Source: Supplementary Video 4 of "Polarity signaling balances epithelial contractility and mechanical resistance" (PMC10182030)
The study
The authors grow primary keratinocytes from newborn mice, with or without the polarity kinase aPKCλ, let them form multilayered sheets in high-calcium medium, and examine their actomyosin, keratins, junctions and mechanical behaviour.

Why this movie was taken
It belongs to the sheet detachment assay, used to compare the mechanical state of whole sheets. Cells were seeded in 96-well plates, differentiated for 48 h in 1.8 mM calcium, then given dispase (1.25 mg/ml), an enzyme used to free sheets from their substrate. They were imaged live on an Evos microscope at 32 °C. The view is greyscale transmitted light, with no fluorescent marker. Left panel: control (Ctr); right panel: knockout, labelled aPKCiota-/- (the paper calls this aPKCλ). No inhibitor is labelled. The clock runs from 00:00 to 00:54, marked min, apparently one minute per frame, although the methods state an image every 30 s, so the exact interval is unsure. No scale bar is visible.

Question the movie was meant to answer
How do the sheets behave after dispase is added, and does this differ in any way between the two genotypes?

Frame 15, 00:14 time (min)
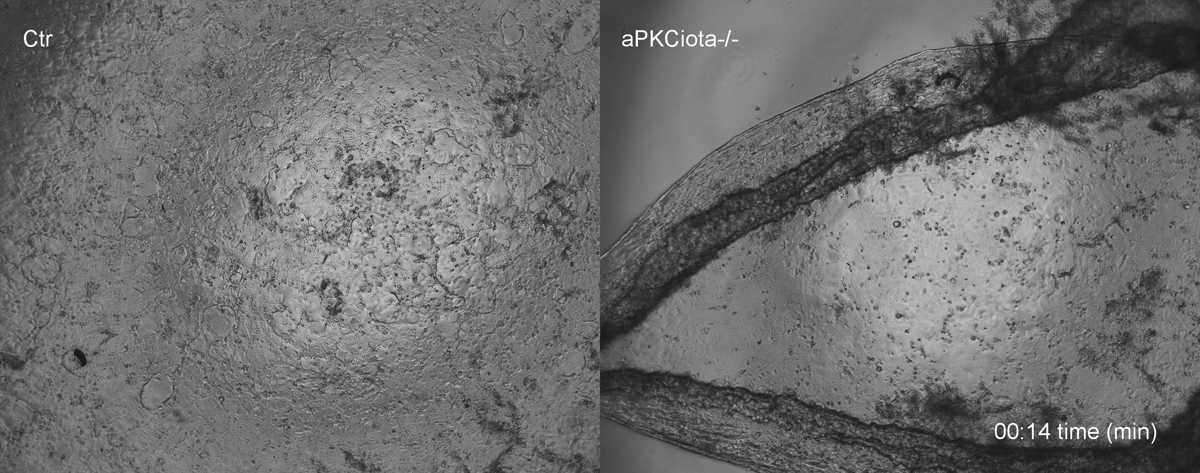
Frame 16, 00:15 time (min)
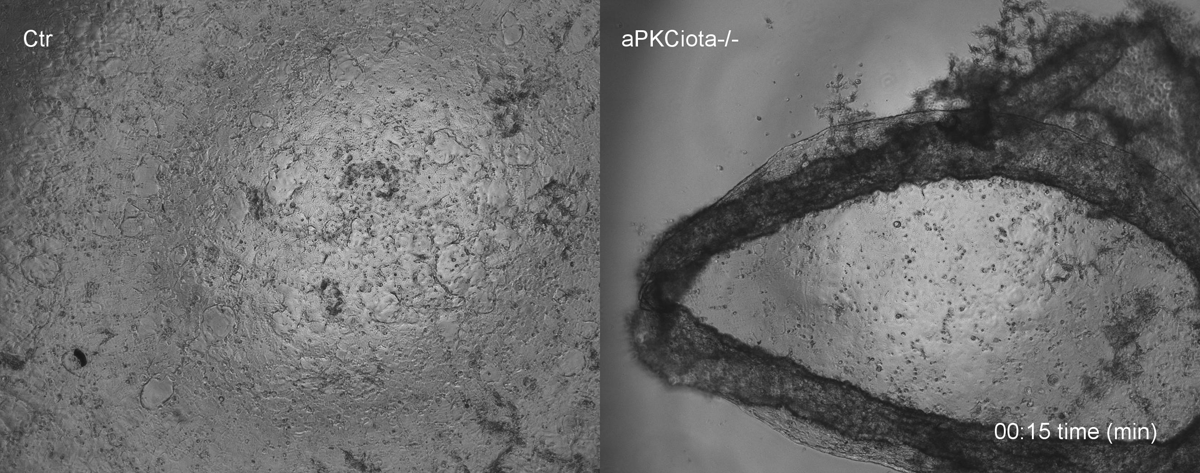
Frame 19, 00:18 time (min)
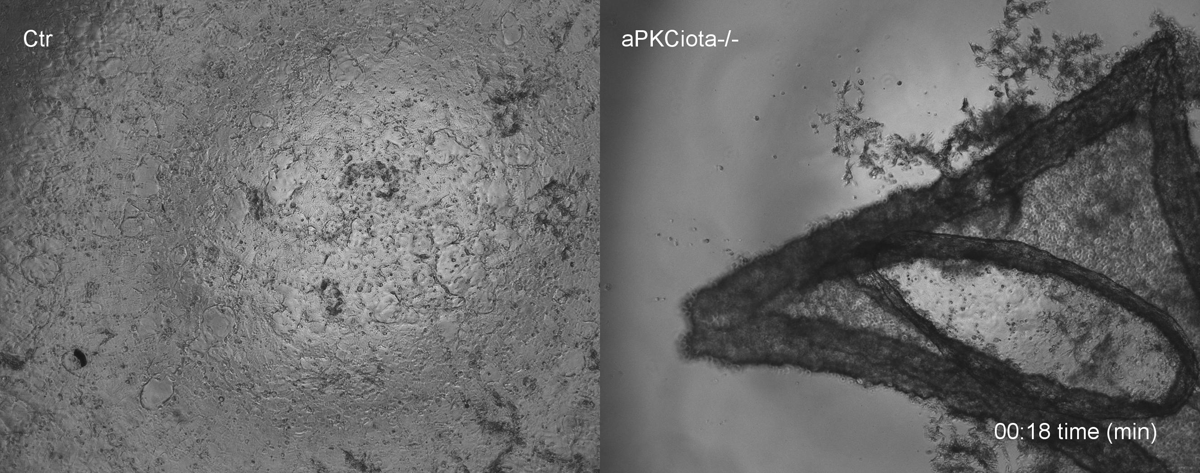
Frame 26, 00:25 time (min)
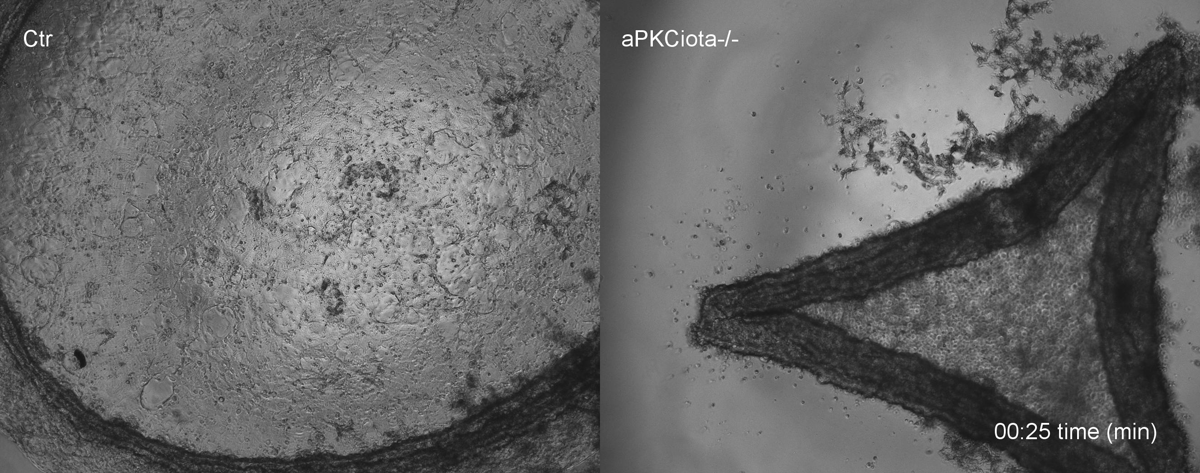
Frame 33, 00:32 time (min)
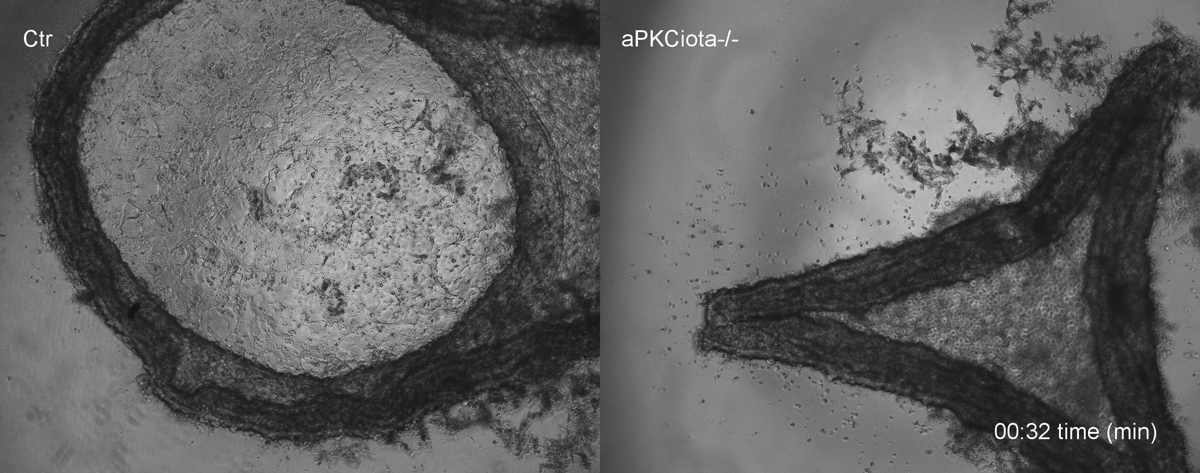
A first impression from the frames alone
Release onset and peel speed differ by unequal factors between the genotypes. Seen: the knockout front enters at minutes 11-12 and its island is gone by minute 20. The control front enters at about minute 22 and its last patch goes by minute 50. Onset differs about twofold, and peeling about threefold when compared at matched island size. Inference: a simple delay in dispase exposure would shift onset but should not by itself slow the front. Stronger matrix adhesion, lower stored tension or a lower effective dispase dose in the control well could change both. There is one field per genotype, so well-to-well variation remains possible. The ratio holds even if frames are 30 s apart.

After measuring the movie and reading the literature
Mutant skin sheet detaches sooner and peels faster
In one mutant and one control well, the mutant skin-cell sheet peeled off nearly three times faster and its edge came into view in half the time, a mismatch that a short shared delay could explain without two separate effects, though this pair of wells cannot prove it.

The tests that would settle cause are missing: replicate wells, a dispase dose series, blebbistatin and an independent mark of when release begins. This movie holds one control and one knockout well, and neither of the two other movies opened shows detachment. What follows describes that one pair.

When dispase cuts the anchorage of a stratified keratinocyte sheet, its edge rolls inward and the attached island shrinks until it is gone. The sheet lacking aPKCλ does this sooner and faster. Its edge enters the field at minute 11.1 and the control's at 22.4, and the last patches are gone by about minutes 20 and 49. Measured from a matched island size, the control takes 2.75 to 2.97 times longer to finish at 9 of 11 sizes; the two smallest give 3.3 and 3.7, on very few knockout frames. The first reader's numbers hold.

The reader is also right that a simple delay is not enough: it misses by 4.8 min with one outline and 3.2 min with another. The step to two unequal effects is weaker. Both fronts advance at near-constant radial speed. A stretch of 2.9 about minute 5.0, or 2.7 about minute 4.2 with the second outline, maps the control onto the knockout. If both sheets start from a similar radius after a similar short lag and differ only in speed, a twofold entry and nearly threefold peeling appear together. I first took the quality of this fit as support. It is not: plain constant speed fits the control as well (0.35 v 0.37 min), and any two such fronts can be mapped onto each other. The shared lag is therefore possible, about 60%, and unproven. Entry into a partial field is also not release at the well edge.

What slows the control is untested here. The paper reports that aPKC loss raises contractility and brings earlier detachment, reversed by blebbistatin, and that monolayers do not differ. Its supplement lists detachment times for 8 control, 3 knockout and 10 double-knockout samples, in panels I could not open. Knockout multilayers have more stress fibres. I favour pre-stress at 55-60%. A thicker or better anchored control sheet (by eye) and weaker enzyme in that well remain open.

The difference itself is published as detachment time, and contractility-driven detachment is known in epithelial tubes and smooth-muscle sheets. Only the front kinetics of this pair are left, a modest addition. The deciding experiment is area-time curves of replicate whole wells across dispase doses and graded blebbistatin.

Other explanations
1. Lower effective dispase dose or activity in the control well. For: slower cutting would slow the front. Against: the paper reports a genotype difference over replicates (n=8 Ctr, 3 knockout, 10 double knockout), whose plot I could not see. Not excluded for this pair; about 20%.
2. Stronger matrix anchorage or thicker sheet in control. For: the control looks denser at the start (by eye). Against: no monolayer difference. No integrin or hemidesmosome measurement found in the passages read; about 20%, and may add to pre-stress.
3. Pure late start or clock offset. Against: rms 4.8 and 3.2 min by two outlines; particle motion after the start decays with time constants of 3.2 and 4.4 frames, similar but not equal. Under 5%.
4. Lag and speed changed independently, as the first reader's title implies. Two parameters fitted to one pair cannot rule this out; about 35%.
5. Field position and shape. Part of both sheets is out of view and entry is not release at the well edge; this can by itself set the onset ratio. The slope is still 2.87 using only the four levels of 35,000 px or less, which are fully in view.
6. Normal well-to-well spread: not excluded.
Percentages for causes 1 and 2 and pre-stress compete with each other; those for lag and speed are a separate question. A 30 s or 60 s frame interval changes speeds and lag, not ratios.

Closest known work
Nearest: PMC10182030 (source, opened), same assay, same direction, plotted as detachment time. What is left as new is only the area-time curve of this one pair: near-constant front speed, and onset and peel ratios compared.
PMC6398478 (opened, passages): MDCK monolayers detach from alginate tubes at a constant rate, J3B1A at a low rate; blebbistatin stops it; rate is read as contractility. Same link between contractility and rate; differs in cell type, days-long scale, no enzyme.
PMC10008632 (opened, passages): smooth-muscle sheets tear off by contractility; 5 µM blebbistatin lowers detached area by about 30%.
PMC3599259 (opened, passages): lifted keratinocyte sheets contract, dependent on the cytoskeleton; no front speed in the passages read.
PMC13680967 (opened, passages): FGD1 loss raises contractility in stratified keratinocytes; dispase used for fragment counts, no detachment time in the passages read.
PMC8932528 (opened, passages): plectin loss raises contractility; dispase fragment assay.
PMC9371707 (opened; no match for dispase, detach or retract).
PMC7954791 (not opened; search extract only): MAGIs, aPKC and tension balance.

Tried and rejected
My first reading took the good fit of a single time-stretch as support for one shared process. A specificity test went against that: the control curve fits plain constant radial speed equally well (0.35 v 0.37 min), so the claim was narrowed to 'two effects are not required'. Pure delay and scaling from clock zero fit worse by both outlines. Texture-correlation outlines under-read the late islands, and their tighter-collapse check was poorer (rms 0.65). Perimeter-based front speed is unusable just after entry (3063 px/frame in the knockout at minute 10). Below 35,000 px the finishing-time ratio rises to 3.3-3.7. Videos 1 and 2 cannot test this. The supplementary figure could not be displayed. Noted in passing: blebbistatin is 100 µM in Methods and 20 µM in the supplement legend.

